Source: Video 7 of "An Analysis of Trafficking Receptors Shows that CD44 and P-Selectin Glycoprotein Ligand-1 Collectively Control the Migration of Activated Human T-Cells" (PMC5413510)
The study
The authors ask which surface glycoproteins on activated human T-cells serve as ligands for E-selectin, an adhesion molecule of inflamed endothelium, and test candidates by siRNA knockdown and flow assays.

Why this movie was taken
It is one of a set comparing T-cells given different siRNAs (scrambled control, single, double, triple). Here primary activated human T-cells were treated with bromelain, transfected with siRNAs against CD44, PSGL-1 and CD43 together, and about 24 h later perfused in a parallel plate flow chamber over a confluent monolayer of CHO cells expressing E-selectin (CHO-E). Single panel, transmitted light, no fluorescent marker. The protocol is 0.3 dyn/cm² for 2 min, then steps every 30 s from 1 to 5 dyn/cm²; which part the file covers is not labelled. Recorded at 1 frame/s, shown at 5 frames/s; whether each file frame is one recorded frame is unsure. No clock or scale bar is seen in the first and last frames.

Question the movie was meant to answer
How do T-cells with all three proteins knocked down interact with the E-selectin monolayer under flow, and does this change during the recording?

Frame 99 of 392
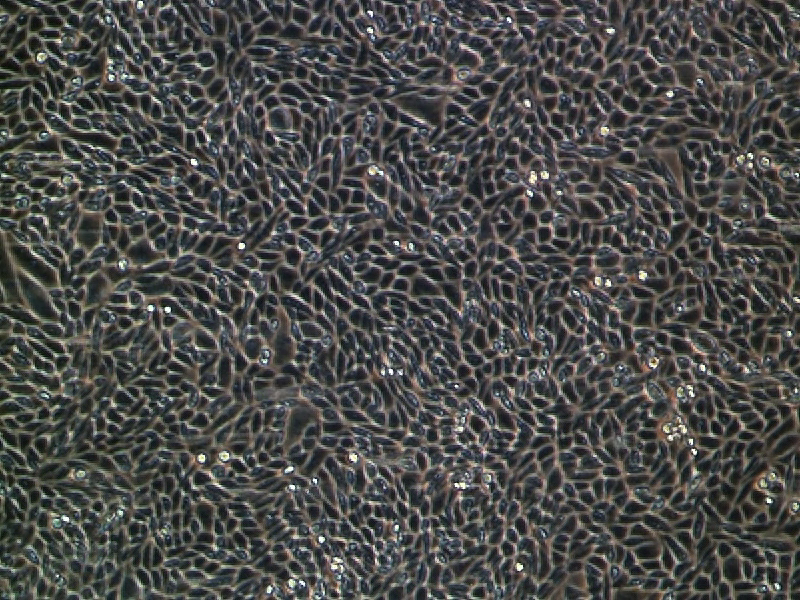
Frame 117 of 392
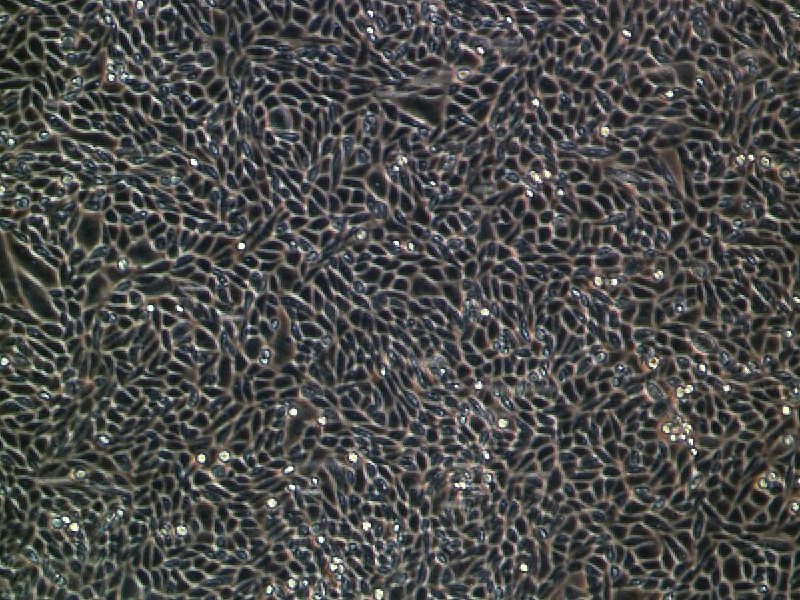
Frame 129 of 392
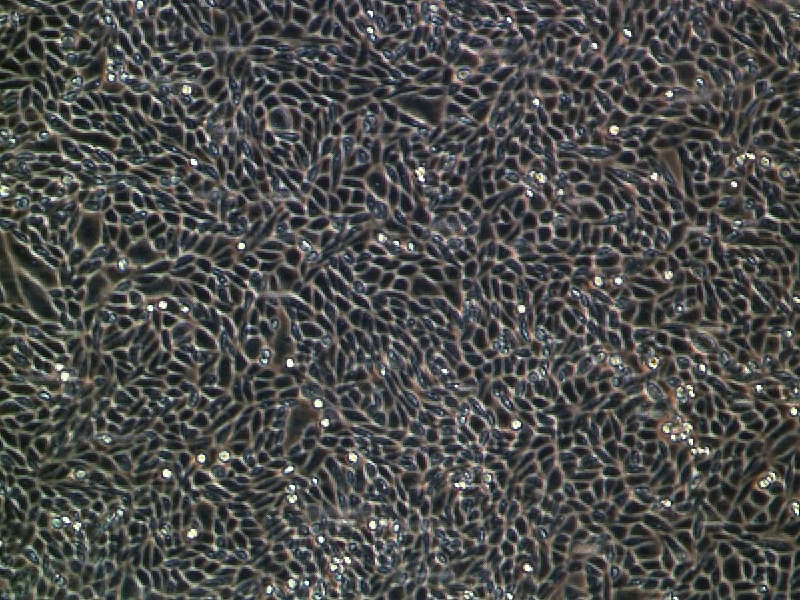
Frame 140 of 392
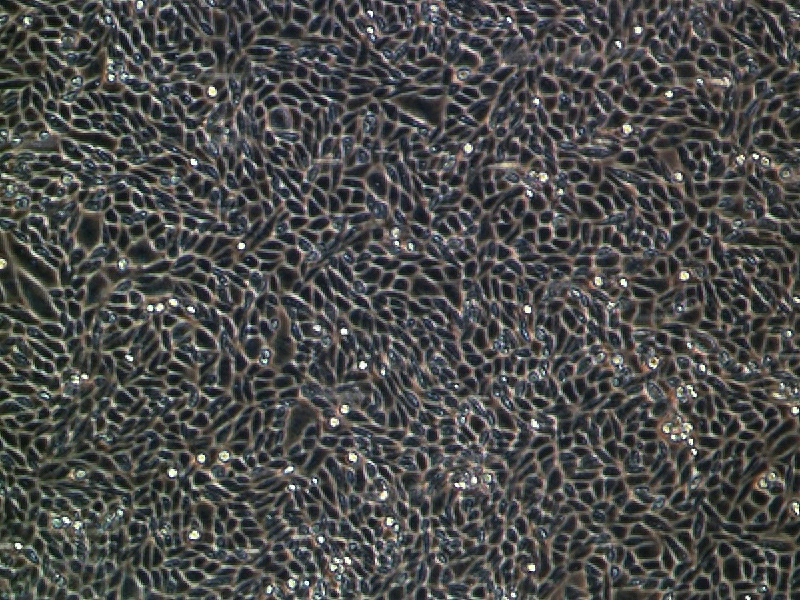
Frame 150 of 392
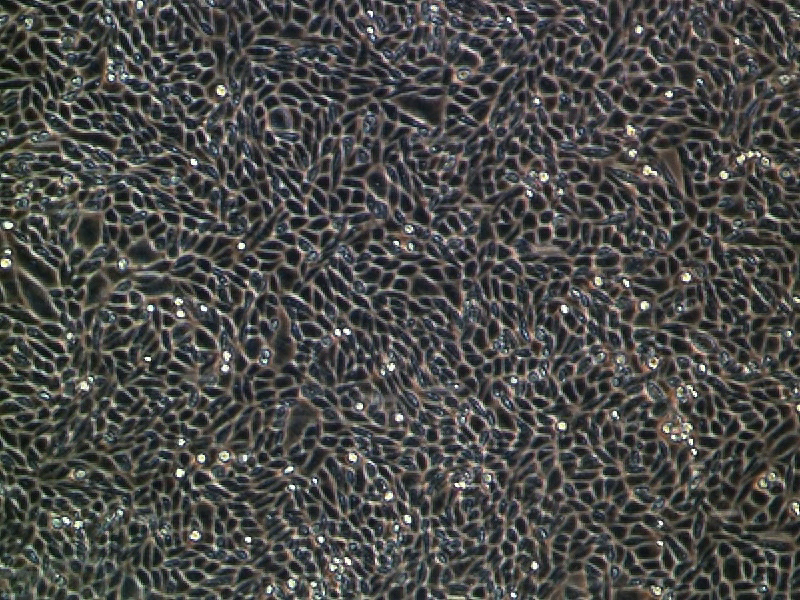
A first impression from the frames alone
A rolling T-cell converts to lasting arrest and then behaves like an anchored cell. Seen: no bright cell occupies this lane position before about frame 90. The newcomer advances about 5-6 diameters by about 157, then almost stops on the sheet. From about 168 to 392 it shifts only about 1.5 diameters in total, in small increments including one across 358-369 near the largest tilt, as a leaning held cell would. Earlier notes suspected that fixed cells may be rounded CHO-E cells, but this one arrived and rolled first, so at least one fixed cell is very probably a T-cell. Established: in other systems selectin rolling can lead to integrin-mediated arrest, and E-selectin engagement of PSGL-1 or CD44 can help activate integrins. Inference: here arrest happened despite siRNA to both, so pre-activated integrins binding CHO surface or matrix ligands, residual protein, another ligand or lodging in a cell junction could hold it.

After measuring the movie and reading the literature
A rolling T-cell stops and stays put
In a flow chamber, a human T-cell given siRNA against three candidate E-selectin partners rolled along the cell layer, stopped, and stayed within about one and a half of its own diameters for the remaining 220-odd frames while others rolled past; a few cells given control siRNA stop in a similar way.

Activated T-cells brought over an E-selectin surface are expected to roll. The question is whether one triple-knockdown cell rolled in, stopped and stayed. What holds it cannot be tested here: no movie has EDTA, a blocker or CHO cells without E-selectin.

The stop itself is real. The cell enters an empty lane at frame 82 and advances in pauses and jumps to x 692 by frame 157. From 170 to 388 it moves only 14.7 px, about 1.5 diameters, with about 1.6 px of it between 355 and 366, while the sheet around it moves 0.1 px or less. The refuting condition, a replacement cell, fails: two rollers pass on either side around frames 310-330 and the stopped cell remains visible between them. Because it came in the stream and rolled at the size of the others, it is very probably a T-cell and not a rounded CHO cell.

It is also rare. Only 5 of 178 moving tracks in this movie advance at least 25 px and then hold for at least 90 frames, 3 of them to the end. Of nine newcomer spots still in place late on, four meet that advance; four moved less and may simply have landed and stuck, and one looks like texture.

The controls argue against a knockdown effect, though not cleanly. With a sensitive tracker the same sequence appears in scrambled (6 of 371), CD44 (3 of 253), PSGL-1 (7 of 185), double (3 of 136) and CD43 (1 of 337) movies. A stricter tracker found none of 283 in scrambled against 3 of 165 here, but it missed a scrambled cell that plainly rolls, stops near frame 275 and stays to 392. Stops therefore do not need the triple knockdown; whether the rates differ is open. The checked PSGL-1 cell released and the CD43 one crept.

'Anchored' is fair as description only. Integrins could hold the cell, but creep also suits very slow selectin rolling or lodging at a border. 'Despite siRNA' is weak: Fig 4B still shows CD44 and CD43 bands in the triple lane, and the authors accept residual binding.

Fig 4C plots rolling cells only; stopped cells are not reported in the passages and supplement text I read. E-selectin rolling leading to LFA-1-mediated arrest is known in neutrophils (PMC3392659), and E-selectin rolling after PSGL-1 and CD44 knockdown in U937 cells (PMC6770432). What is left is a solid but ordinary observation, and a reminder that counting rollers may overlook a few stopped cells.

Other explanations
1. Identity swap: excluded by the spot staying in view between passing rollers; 0.02. 2. Rounded CHO-E cell or debris: it arrived and rolled at roller size; 0.04. 3. Drift or compression: drift 0.15 px or less, local shift 0.1 px or less; excluded as cause of the motion. 4. Triple knockdown produces or favours stopping: the strict tracker leans this way (3 of 165 against 0 of 283 scrambled), but it missed the scrambled cell seen by eye, and the sensitive tracker narrows it (5 of 178 against 6 of 371). A modest difference in rate is not excluded; 0.15. 5. Lodging at a CHO border: not excluded, the spot lies beside a cell border; 0.2. 6. Very slow selectin rolling or residual-ligand hold: not excluded, the cell creeps 1.5 diameters; 0.35. 7. Integrin-mediated arrest: no direct test; 0.35.

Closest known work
Nearest: PMC3392659 (opened in passages): E-selectin binding to PSGL-1 shifts LFA-1 to intermediate affinity and can trigger firm arrest where ICAM-1 is dense enough. Same: rolling to arrest on E-selectin. Differs: neutrophils, ICAM-1 present. PMC6770432 (opened in passages): U937 cells with PSGL-1 and CD44 knocked down lose only 43% of recruitment on E-selectin and roll faster. Same: interaction survives double knockdown. Differs: rolling, not lasting arrest. PMC5413510 (source, opened in passages): residual binding stated, arrest not. PMC3823987 and PMC13299323: abstract openings only. Left as new: only the description of rare lasting stops in this T-cell and CHO-E assay, in knockdown and control cells.

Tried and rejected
Against the reading: the strict tracker found 0 of 283 holds in scrambled and broke the target at frame 248, as did the sensitive one; the PSGL-1 cell released; the CD43 movie gave 1 of 337 and none to the end, and its viewed cell crept throughout. Strict zero rollers in CD43 came from leftward flow; mirrored in a check. Some sensitive-tracker holds are likely texture: two scrambled ones end at the same place (548, 79-87), so its counts are upper estimates, and track counts are fragments, not cells. Steady-spot counts (9 main, 8 scrambled, 11 CD44, 37 PSGL-1, 9 double, 1 CD43) need no roll-in and suffer from sheet movement, so I do not compare them; of the two scrambled spots (548,81) and (96,417) neither shows a clear lasting stop in the kymograph. The first tracker linked cells to static texture; discarded. A check gave no output. Shear-step times could not be read from mean velocity, so I cannot assign a stress to the hold.

